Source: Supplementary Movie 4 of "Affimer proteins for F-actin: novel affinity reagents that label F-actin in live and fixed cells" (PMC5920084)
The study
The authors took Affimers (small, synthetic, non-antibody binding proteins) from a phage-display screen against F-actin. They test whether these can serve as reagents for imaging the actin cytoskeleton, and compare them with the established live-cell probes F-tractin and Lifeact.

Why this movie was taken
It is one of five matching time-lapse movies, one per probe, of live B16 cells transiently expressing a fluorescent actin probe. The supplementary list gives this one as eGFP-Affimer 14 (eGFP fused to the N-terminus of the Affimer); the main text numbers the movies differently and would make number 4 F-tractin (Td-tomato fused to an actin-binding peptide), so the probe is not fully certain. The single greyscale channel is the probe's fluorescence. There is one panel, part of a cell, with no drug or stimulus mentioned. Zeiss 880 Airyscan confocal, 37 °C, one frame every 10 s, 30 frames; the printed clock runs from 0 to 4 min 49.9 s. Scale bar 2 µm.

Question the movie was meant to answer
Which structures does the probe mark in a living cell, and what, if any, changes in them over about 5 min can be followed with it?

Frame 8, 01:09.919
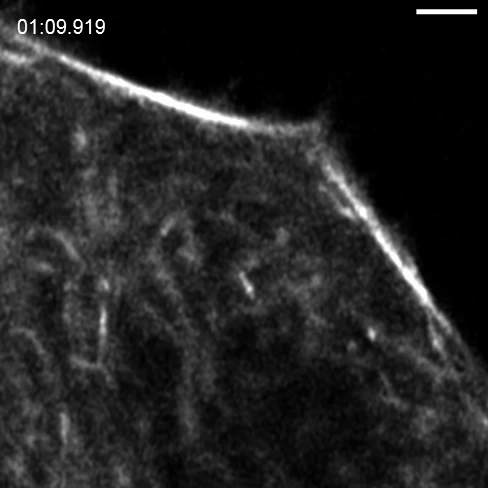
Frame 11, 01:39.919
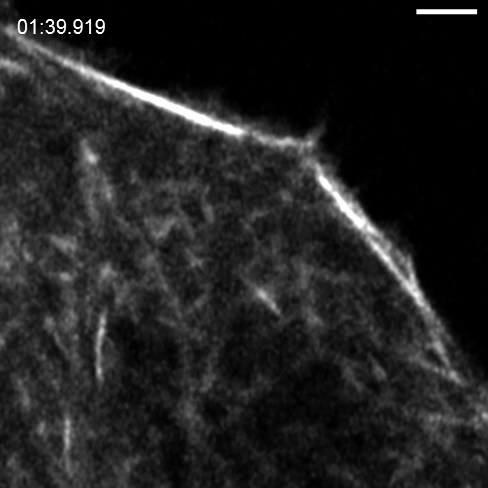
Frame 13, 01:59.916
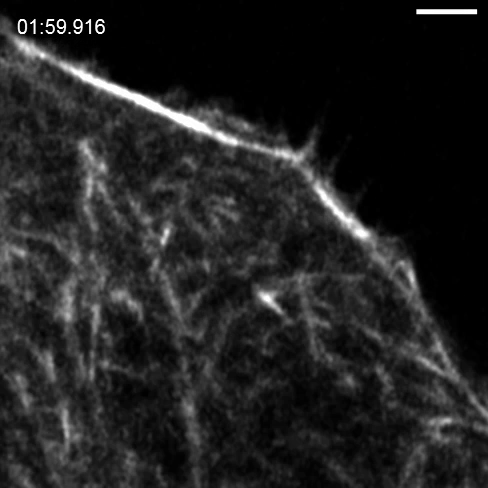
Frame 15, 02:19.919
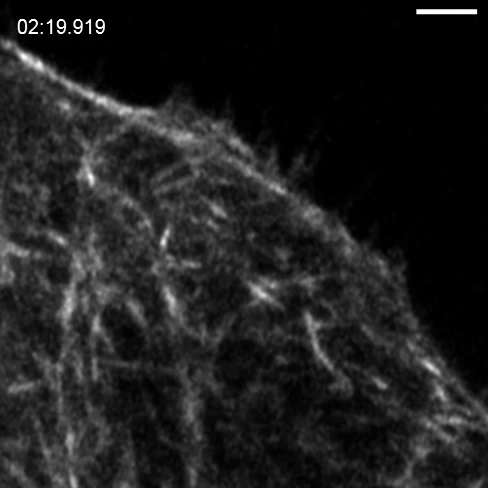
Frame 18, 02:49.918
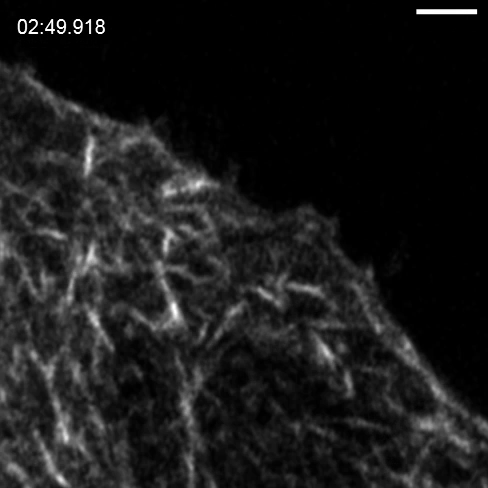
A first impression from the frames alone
One actin focus stays within a few tenths of a micrometre for about 2 min while changing from spot to aster to rod. A bright focus can be followed from about 1:00 to 3:10 at nearly the same place although the nearby margin retracts by micrometres. It is a diffuse spot at first, has strands converging on it at 2:00-2:10, is a dense blob at 2:20-2:30 and a steep rod from 2:40. The notes treat interior bundles mostly as short-lived or re-forming. A fixed site that changes architecture suggests a substrate- or organelle-tethered organiser, such as an adhesion, podosome-like core, or myosin aster (inference). Different structures successively entering the focal plane at one place would look similar.

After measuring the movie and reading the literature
Lasting actin node joined by a moving focus
A faint actin junction stays within about half a micrometre for two minutes inside one retracting cell, but the apparent change from spot to star to rod mixes it with a second bright focus that moves towards it, and lasting junctions of this kind are common in all the cells examined.

What cannot be tested comes first: there is one plane, one channel and no substrate mark, so anchoring, height and molecular cause stay open. This is one event in one cell.

The first reader saw one actin focus stay nearly still for two minutes while changing from spot to aster to rod. The shapes are real. The stillness is partly real. With a low detection threshold, a faint maximum lies within 0.4 µm of one point in 14 of 14 frames; with stricter thresholds in 12 or 10 of 14. An earlier version of this report relied on the strict threshold alone and was too negative.

The single object is not supported. The dense blob at 2:20-2:30 is a second, lower focus. It lies about 1.1 µm further out by frame 18 than in frame 13, while the faint upper maximum remains near its place. The rod spans both. Whether the second focus slides or is rebuilt by successive bundles is untested, and track identity depends on threshold.

Nor is the persistence peculiar to this site. Four other sites in this cell match it at the low threshold, although only 0.4% of random points do. The interior holds 12 unbroken tracks of 14 or more frames, against 0.65 expected after shuffling. Of two other sites inspected, one goes from rod to star to rods, and the other keeps a rod for about a minute. Lasting sites occur in 4 of 4 matching movies scored: 20, 29, 29 and 58, against jittered means of 1.4, 1.4, 0.2 and 5.9. The change of shape was not tested there.

Against ordinary turnover stands the fact that the upper node keeps its place while the margin retracts 2.3 µm, which an anchor would also explain. Against an anchor stand the drift of the bright peak and an apparent inward carriage when the edge arrives, the latter at poor match quality. Focus is a serious confound: fine detail is low during the spot phase and recovers with the rod, and the cable test is weak through saturation.

The best reading is remodelling at a lasting network node joined by a second focus (inference). The paper reports only moving short bundles for Affimer 14; Fig. 6 shows this cell without marking the node, and Fig. 7 shows slow exchange of the probe. The nearest paper, PMC5708734, already describes cortical nodes that elongate, fork, split, merge and move. What remains is one longer example in a retracting B16 cell.

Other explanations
1. Focal-plane or thickness change shows different layers (about 35% as main cause of the shape sequence; overlaps with the best explanation). For: interior fine contrast falls from 0.171 (frame 1) to 0.126 (frame 6) and returns to 0.163 (frame 18), so spot and aster fall in different phases. Against: cable width 12-16 px in frames 3-14 without a matching jump, but the cable is saturated, so weak.
2. Substrate-tethered adhesion or podosome-like core (about 15%). For: the faint upper maximum stays within 0.4 µm while the edge retracts 2.3 µm. Against: other sites persist equally, the strict-threshold peak drifts about 0.7 µm from frame 7 to 11, and structures seem to be carried inward at frames 20-21, although that match is poor. Untested without a marker.
3. Myosin-driven gathering or an organelle-attached focus (about 20%). For: strands meet at frames 13-14 and the lower focus moves 1.1 µm towards the node. Against: one event, no myosin or organelle channel.
4. One bundle tilting from end-on to lengthwise (about 10%). Against: several strands and two simultaneous maxima at frames 13-16.
5. Drift, repeats or splices (under 5%). Interior patches do not share the outward shift of frames 15-17 and no repeated frame was found.

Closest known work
PMC5708734 (opened; nearest): actin clusters in NRK cells are nodes of the cortical mesh that elongate, become fork-like, split, merge, shrink and move along the mesh in 1 s to tens of seconds. Same kind of remodelling; differs in cell, Lifeact probe, smaller clusters, mainly ventral membrane. What is left as new is only an example about 2 min long in one retracting B16 margin with an Affimer probe.
PMC5316839 (opened): vortex to star to aster in HeLa, Arp2/3-driven and not myosin-driven; differs in adhesion-stage timing and no rod ending.
PMC5070803 (opened): DAAM1 nodes grow asters after latrunculin washout, then become bundles; drug-induced.
PMC7877910 (opened): myosin II pulses turn cortex into thin stress fibres; has myosin and adhesion channels.
PMC13632457 (opened in passages): formins in B16-F1 cortex and rear retraction; no node sequence in the passages read.

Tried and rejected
My first claim, that the site holds no focus in more than 10 of 14 frames and so is not stationary, was narrowed after a lower threshold found 14 of 14. Following the brightest peak mixes two foci. Gap-closed linking has too high a shuffled null. Frame shuffling cannot judge static sites in S3 and S5, so position jitter was used instead. A check track counts (32 of 7 or more) include margin cable pieces; interior-only strict counts are 22 against 0.7. Template matching follows whatever is bright, and patch flow was unreliable at some sites. Cable width as focus test limited by saturation. Early margin positions are clipped by the clock mask.

